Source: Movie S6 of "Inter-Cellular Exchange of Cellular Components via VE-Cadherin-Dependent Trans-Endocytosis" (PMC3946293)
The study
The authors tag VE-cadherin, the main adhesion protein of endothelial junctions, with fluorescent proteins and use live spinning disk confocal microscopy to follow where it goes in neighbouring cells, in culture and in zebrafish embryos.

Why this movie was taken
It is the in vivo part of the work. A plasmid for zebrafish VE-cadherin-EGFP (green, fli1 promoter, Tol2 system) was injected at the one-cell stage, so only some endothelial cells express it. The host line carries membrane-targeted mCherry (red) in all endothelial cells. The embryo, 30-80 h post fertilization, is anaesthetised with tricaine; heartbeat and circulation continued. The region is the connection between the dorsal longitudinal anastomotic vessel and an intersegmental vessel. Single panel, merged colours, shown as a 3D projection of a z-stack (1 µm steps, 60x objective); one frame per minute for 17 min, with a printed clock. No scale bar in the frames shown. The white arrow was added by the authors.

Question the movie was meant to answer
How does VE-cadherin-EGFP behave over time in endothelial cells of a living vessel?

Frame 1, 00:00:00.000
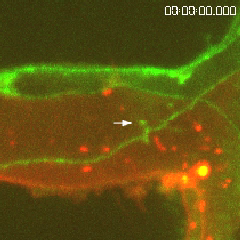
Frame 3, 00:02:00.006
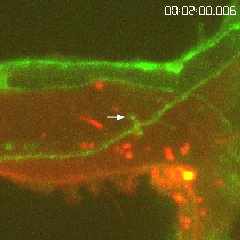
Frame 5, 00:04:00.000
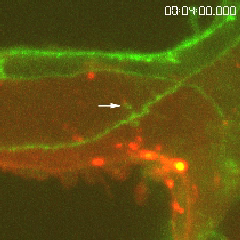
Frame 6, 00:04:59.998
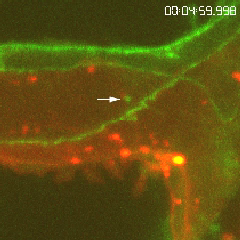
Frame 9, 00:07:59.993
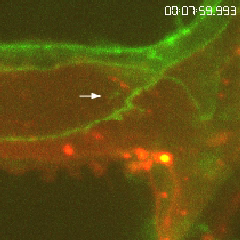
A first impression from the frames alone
A VE-cadherin branch fills its neck, thins, and leaves a compact punctum while the parent junction stays continuous. Seen: the branch is joined to the junction at 0-4 min, the neck is fullest at 3 min, the tip is compact at about 5 min, and no link is detectable from 6 min. Inference: this looks like scission of adhesive membrane rather than retraction, because the tip does not move back to the line. If cadherin pairs stayed bound, the punctum could hold membrane from both cells (trans-endocytosis). The merged projection cannot show which cell received it. The arrow shows the authors also singled this out.

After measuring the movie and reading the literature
Junction bud separates in a living fish vessel
In one living zebrafish vessel, one small branch of the adhesion protein VE-cadherin lost its visible link to the cell junction within about six minutes and left a separate dot; the original paper already reports this event, and the movie does not show which cell received the dot.

VE-cadherin joins endothelial cells, and pieces of a junction can be taken in by the cell that made the protein or, as this paper argues, by its neighbour. The tests that would settle either point, unprojected stacks at short intervals and a second label in the neighbour, cannot be run on this movie.

What is seen concerns one branch in one vessel. For four frames a spur links a bright tip to the junction, its neck 44-52 grey levels above background. The neck then falls to 29, 18, 12 and 11 by 7 min while the junction stays at 48-62; empty positions give 0-13. Synthetic necks show that a tether below about 10 levels would be missed. The link is therefore lost, to within one fifth of its early brightness, from about 6 min. Filling at 3 min is only a plateau.

Three results weaken a clean pinch-off. The tip dims, by 44% in peak and 64% integrated. The gap widens partly because the junction below the tip moves. After frame 8 haze blocks measurement. Scission is the best reading, at about 60%; a thin tether or a moving junction remains possible. Zebrafish junction-based lamellipodia keep a similar 6-min clock but end in merging.

Buds that separate are visible in one of three other movies opened: in S1, in culture, detached bright bodies rise from 0-1 to 4 by 14 min. In S3, puncta across the junction fall from 18-27 over the first 36 min to none at 60 min, with blebbistatin added at 20 min, though the cells also move. Neither tests zebrafish.

The recipient cannot be named. Green is higher on the tip's side of the line in 18 of 18 frames, though barely in frame 3, and this is not glow from the bright vessel edge. Fig 7C shows the same haze. But further left on that side green is no higher than across the line, and the haze could be another wall in the projection. The tip may be in the labelled cell itself; the paper's 'adjacent endothelial cells' is equally unproven here. In culture, a later study found 81% of internalized vesicles endocytosed and 9% transferred.

The event is not new. Fig 7D shows it at 0, 4, 6 and 8 min, the text likens it to trans-endocytosis, and Fig 8 draws the necked bud closing into a double-membrane vesicle. What remains is a measured neck and a caution about the recipient. Interest is low.

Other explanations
1. Persistent tether below detection: about 20%. For: limit of about 10 units; punctum dims. Against: neck falls more than the punctum peak.
2. Junction remodelling past a static adhesive patch (junction-based lamellipodium, double junction): about 13%. For: punctum nearly still in frames 5-8 while the junction below shifts several px; VE-cadherin JBL in zebrafish have a median of 6 min. Against: JBL junctions merge afterwards; not seen through frame 8, later untestable.
3. Separate fold or vesicle overlapping in projection or leaving focus: about 7%. For: haze and focus change after frame 8; another punctum on the same side in frames 1-2 is gone by frame 3 with no neck seen. Against: neck present in 4 of 4 early frames, similar depth in Fig 7C (inferred).
4. Bleaching or display scaling: not supported in frames 1-8, junction signal stable.

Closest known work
PMC3946293 (source, opened): nearest; same event and same interpretation. Left as new: only a neck measurement with a detection limit, and a caution about the recipient.
PMC4947187 (opened in passages): HUVEC VE-cadherin leaves trailing ends of asymmetric junctions; in a mosaic assay 81% of internalized vesicles were endocytosed and 9% transferred from adjacent cells. Same: VE-cadherin bodies leaving a junction. Differs: culture; own-cell uptake is commoner.
PMC6119192 (opened in passages): junction-based lamellipodia with VE-cadherin in the zebrafish DLAV, median 6 min. Same tissue and timescale; differs because junctions merge.
PMC6510885 (keyword passages): no trans-endocytosis passage found.
PMC4896261 (not opened, abstract opening only): annular gap junction review, analogous process.

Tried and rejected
A ray-based neck measure mistook the neck for the punctum in frame 4 and chose wrong directions late; replaced by a connectivity bottleneck with null points. Nulls reach 27-67 in frames 9, 10, 12, 13 and 18 and the frame 9 trace misses the kink, so frames after 8 were not used for the neck. Red at the punctum is too noisy to assign a cell. Edge glow as the source of the haze was tested and not supported. My first draft gave own-cell uptake 60% given scission; lowered to even because the far-left green on the same side is not raised.

